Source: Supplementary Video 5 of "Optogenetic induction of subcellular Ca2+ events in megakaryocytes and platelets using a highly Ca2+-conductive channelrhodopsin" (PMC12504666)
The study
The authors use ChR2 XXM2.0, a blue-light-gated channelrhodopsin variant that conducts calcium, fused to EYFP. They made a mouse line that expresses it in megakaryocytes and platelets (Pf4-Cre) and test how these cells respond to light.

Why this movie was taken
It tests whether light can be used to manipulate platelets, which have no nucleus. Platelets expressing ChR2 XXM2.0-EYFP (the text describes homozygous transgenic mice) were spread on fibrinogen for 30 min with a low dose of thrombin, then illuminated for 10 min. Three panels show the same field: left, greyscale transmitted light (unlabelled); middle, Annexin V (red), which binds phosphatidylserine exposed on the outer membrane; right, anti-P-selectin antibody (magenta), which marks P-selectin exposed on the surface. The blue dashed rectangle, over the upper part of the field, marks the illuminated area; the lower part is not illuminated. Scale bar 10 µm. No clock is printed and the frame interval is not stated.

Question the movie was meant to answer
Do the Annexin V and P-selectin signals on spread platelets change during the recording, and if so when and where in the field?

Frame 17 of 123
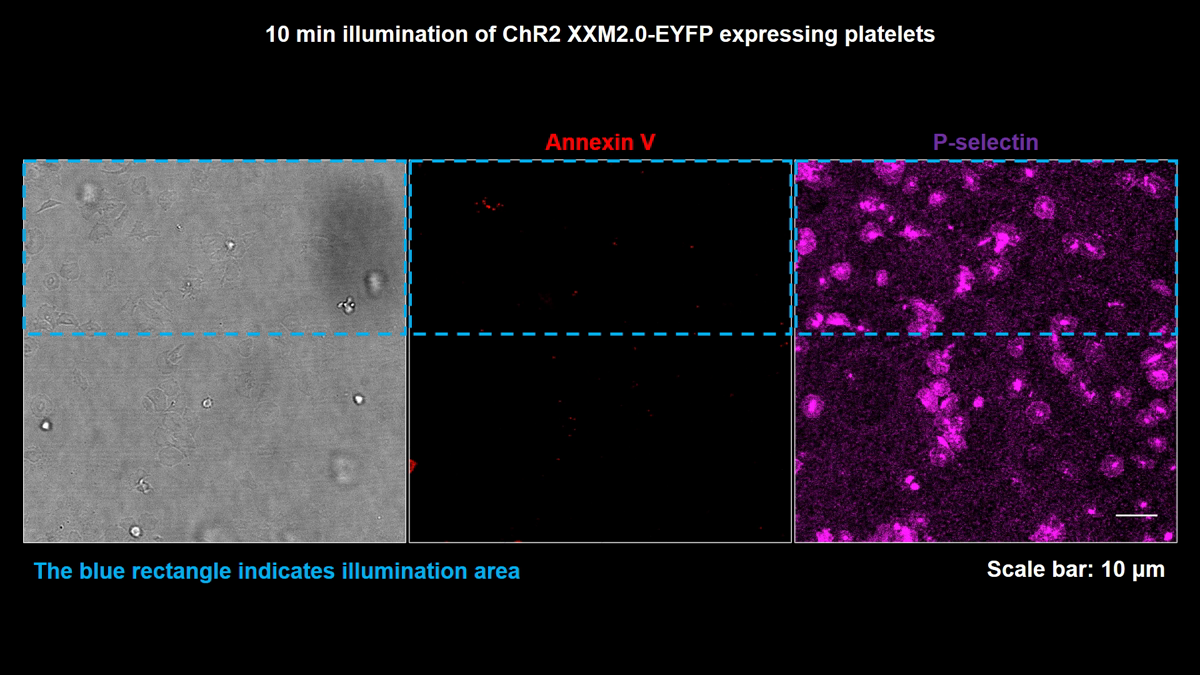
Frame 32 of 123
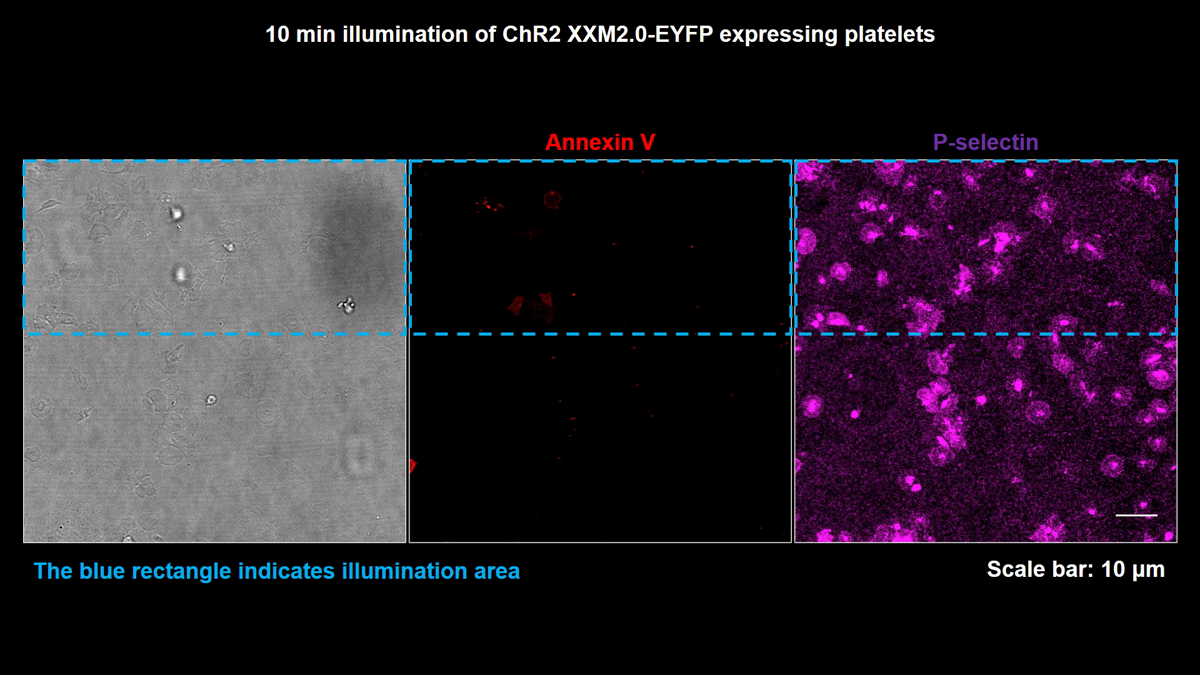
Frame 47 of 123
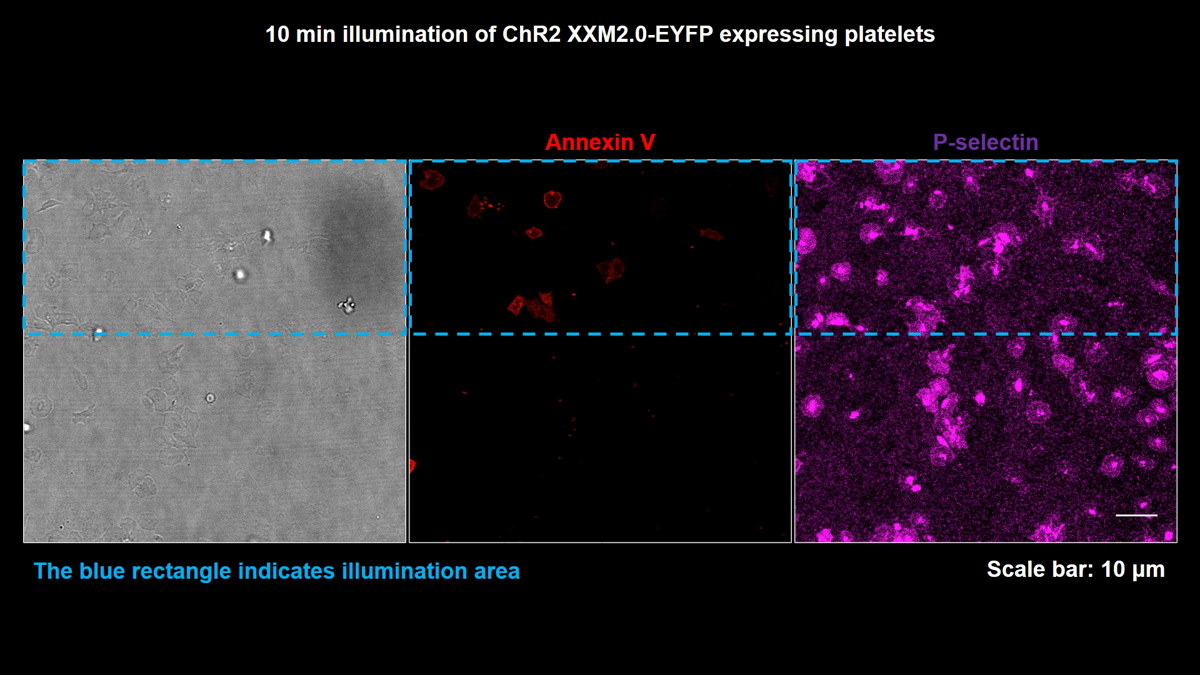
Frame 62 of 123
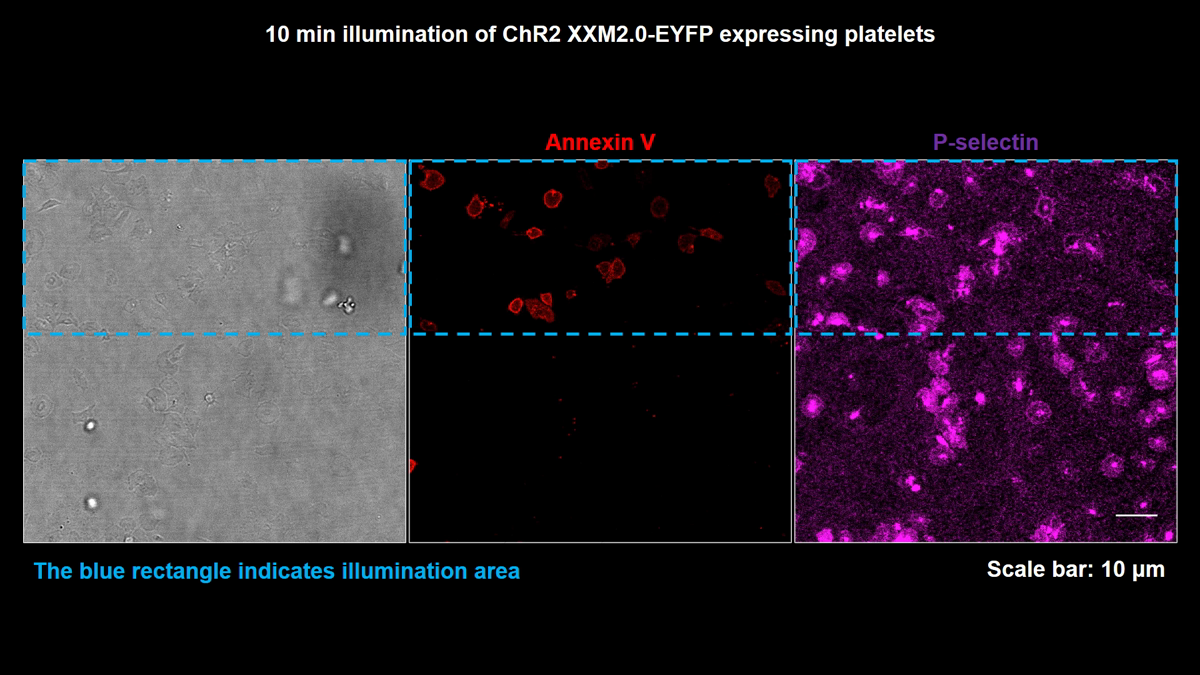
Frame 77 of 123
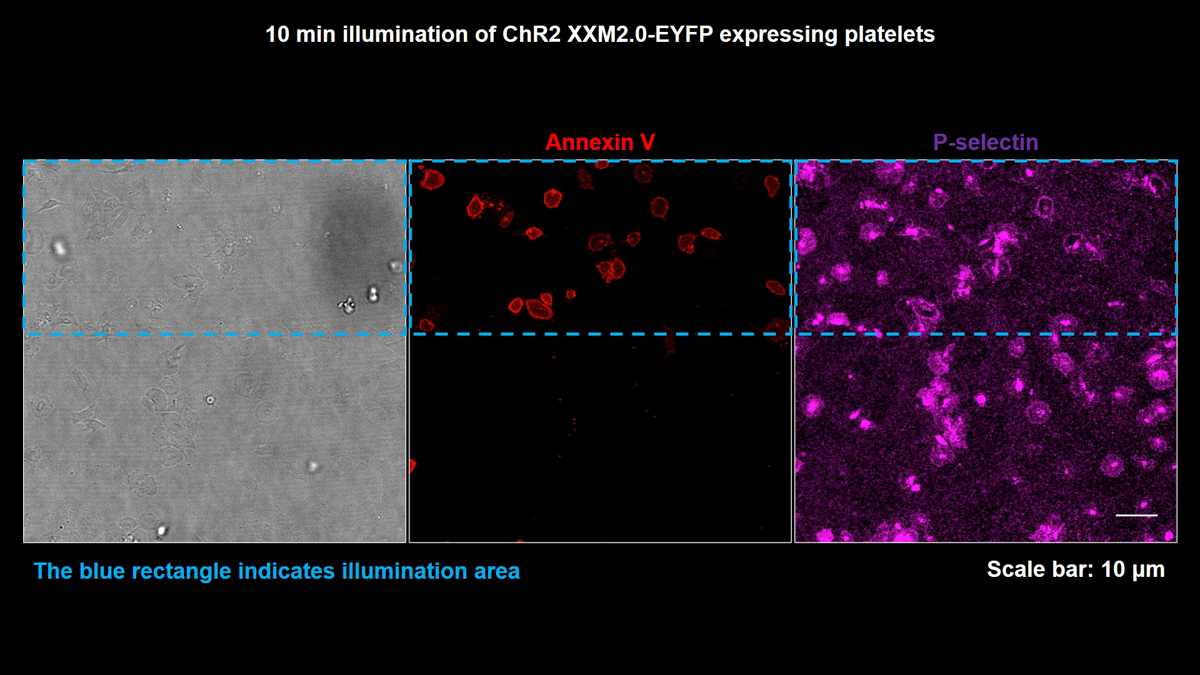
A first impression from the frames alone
One-by-one, nearly steady recruitment into the phosphatidylserine-exposing state, not yet saturated. Seen: the first whole-cell Annexin V signal appears around frames 14-17. Clear responders then number about 3, 11, 19, 27 and 34 at frames 32, 47, 62, 77 and 92 (counts from the notes), and faint new cells still appear after frame 108. Established: channelrhodopsins open within milliseconds and scrambling needs high, sustained calcium. Inference: the delay lies downstream of the channel. A near-constant recruitment rate suggests either a very broad spread of calcium thresholds or a random trigger in each cell, such as mitochondrial permeability transition, rather than one shared dose threshold. Slow Annexin V binding could smear onset times but would not easily leave neighbours tens of frames apart.

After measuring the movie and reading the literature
Lit platelets switch membrane state one by one
In one field under continuous light, 37 platelets each stayed silent and then began, at separate times spread over most of the recording, to show the clotting lipid phosphatidylserine; what sets each cell's waiting time was not tested.

The tests that would decide the cause cannot be run: EYFP, calcium and mitochondrial potential were not recorded for these platelets, and no second platelet movie exists. What follows concerns one field.

Platelets carrying a calcium-conducting channel were lit continuously, yet did not become phosphatidylserine-positive together. The file contains 48 distinct images, each repeated two or three times. In 37 of 37 selected regions, Annexin V stayed at baseline and then lifted off, with onsets from file frame 13 to 104, nearly evenly spread. The first reader's counts are close to mine. In the unlit half 0 of 29 P-selectin objects turned positive, against 12 of 16 in the lit half; nine small faint patches do appear there. One of 37 cells crosses threshold after frame 108, so late recruitment is weakly supported, though my selection under-counts late cells.

The interpretation needs changing. A steady number of responders from a finite pool is not a constant hazard. With five to eight silent lit cells, the per-cell rate rises five-fold from the first to the third quarter and a memoryless trigger is rejected (Weibull shape 1.9-2.0; 1.4-1.5 with a dead time). Three results go the other way. The rate does not rise further in the last quarter (four events). Constant hazard survives for fitted onsets if 16-25 lit cells were silent and a dead time is allowed, or in interior cells alone with a dead time. And the paper's average of about 60% responders would imply some 25 silent cells here, while P-selectin may not reveal them all. So the evidence for a rising hazard is moderate.

The claim that the delay lies downstream of the channel is unproven. In one illuminated megakaryocyte calcium signal climbs gradually over three minutes; whether platelets do so is untested. The account I favour is calcium load accumulating to a limit that differs between cells. A random mitochondrial trigger whose rate grows with calcium would look the same.

Onset was unrelated to position inside the field or to neighbours, but only strong coupling could have been detected. This contrasts with thrombin-driven synchronous ballooning in aggregates and agrees with non-synchronised ballooning of washed platelets on fibrinogen (PMC5459805).

The paper gives the before/after pair and the 10-minute percentage (Fig. 8); I found no time course. Threshold-like conversion that varies between platelets is established (PMC8608364). This is a light-driven new case of a known kind. Deciding test: onset against per-cell EYFP and red calcium signal at two light powers; accumulation predicts that onset times scale with dose.

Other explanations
1. Memoryless random trigger after a short dead time, about 0.20. For: not rejected with 16-25 silent cells plus dead time (fitted onsets), nor in interior cells alone with dead time and 5 or more silent; at 8 silent its AIC is only about 2-3 worse than Weibull or log-normal, and at 16 silent it is level with the best. Against: rejected for the full set with 0-8 silent cells (dead-time p 0.0001-0.02), and for threshold onsets at every silent number tried.
2. Random or multi-step trigger whose rate grows with calcium or mitochondrial damage, about 0.18. Same prediction as the leading account; not separable here.
3. Uneven light as chief cause, about 0.04. Edge ROIs are later on average (28.9 v 22.1 images, p 0.11); against: interior cells span the full range with no x or y trend (p 0.91, 0.75). Local light was not measured.
4. Slow or limiting Annexin V binding as cause of the stagger, about 0.02. 0.35 ug/ml was present throughout; it slows each rise and delays detection by roughly 2-3 images, but does not explain long flat baselines beside bright neighbours. A saturating-probe control does not exist.
5. Neighbour-to-neighbour spread, about 0.01. Moran p 0.38-0.72, nearest-neighbour p 0.36; touching ROIs differ by up to 28 images, though some pairs are close. Power was 0.88 for 75% shared variance, 0.57 for 50%, 0.28 for 25%: weak coupling is not excluded.

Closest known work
NEAREST OPENED: PMC8608364, review: cytosolic calcium varies between platelets, and passing a mitochondrial calcium threshold for PTP opening converts this into all-or-nothing PS exposure; cites Obydennyy et al. on single platelets (original not opened). Same: threshold-like, cell-by-cell conversion. Differs: receptor agonists. Left as new: light-driven entry in all cells at once, and a measured spread of 37 onsets with a hazard analysis.
PMC5459805 (opened): ballooning is synchronous within aggregates through thrombin, but non-synchronised in washed human platelets on fibrinogen given ADP or U46619. Same: asynchronous conversion on fibrinogen. Differs: stimulus, species, readout.
PMC7062866 (opened): review; 20-40% responders with collagen plus thrombin, over 90% with ionophore; cites Alberio 2017 on delayed onset (title only).
PMC5052641, PMC12382986 and PMC6012506: opened by keyword; no onset distribution found. The only optogenetic platelet paper found was the source. Ten searches were used; closed papers were not reachable.

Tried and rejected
Rejected as cause: repeated frames, drift, saturation. No support found: spatial trend, neighbour clustering (power), starting P-selectin (rho 0.06, p 0.73; without edge cells 0.30, p 0.12). Models: constant hazard with and without dead time, immune fraction, Weibull, log-normal, normal, for 0-25 silent cells. Log-normal fits about as well as Weibull and allows a late fall, so the law is not identifiable. My first draft said recruitment stopped at frame 104 and quoted a four- to five-fold rise; corrected to 1 of 37 crossing threshold after frame 108 and to 5.0-5.5-fold (3.8-fold with 25 silent). EYFP dose could not be tested.

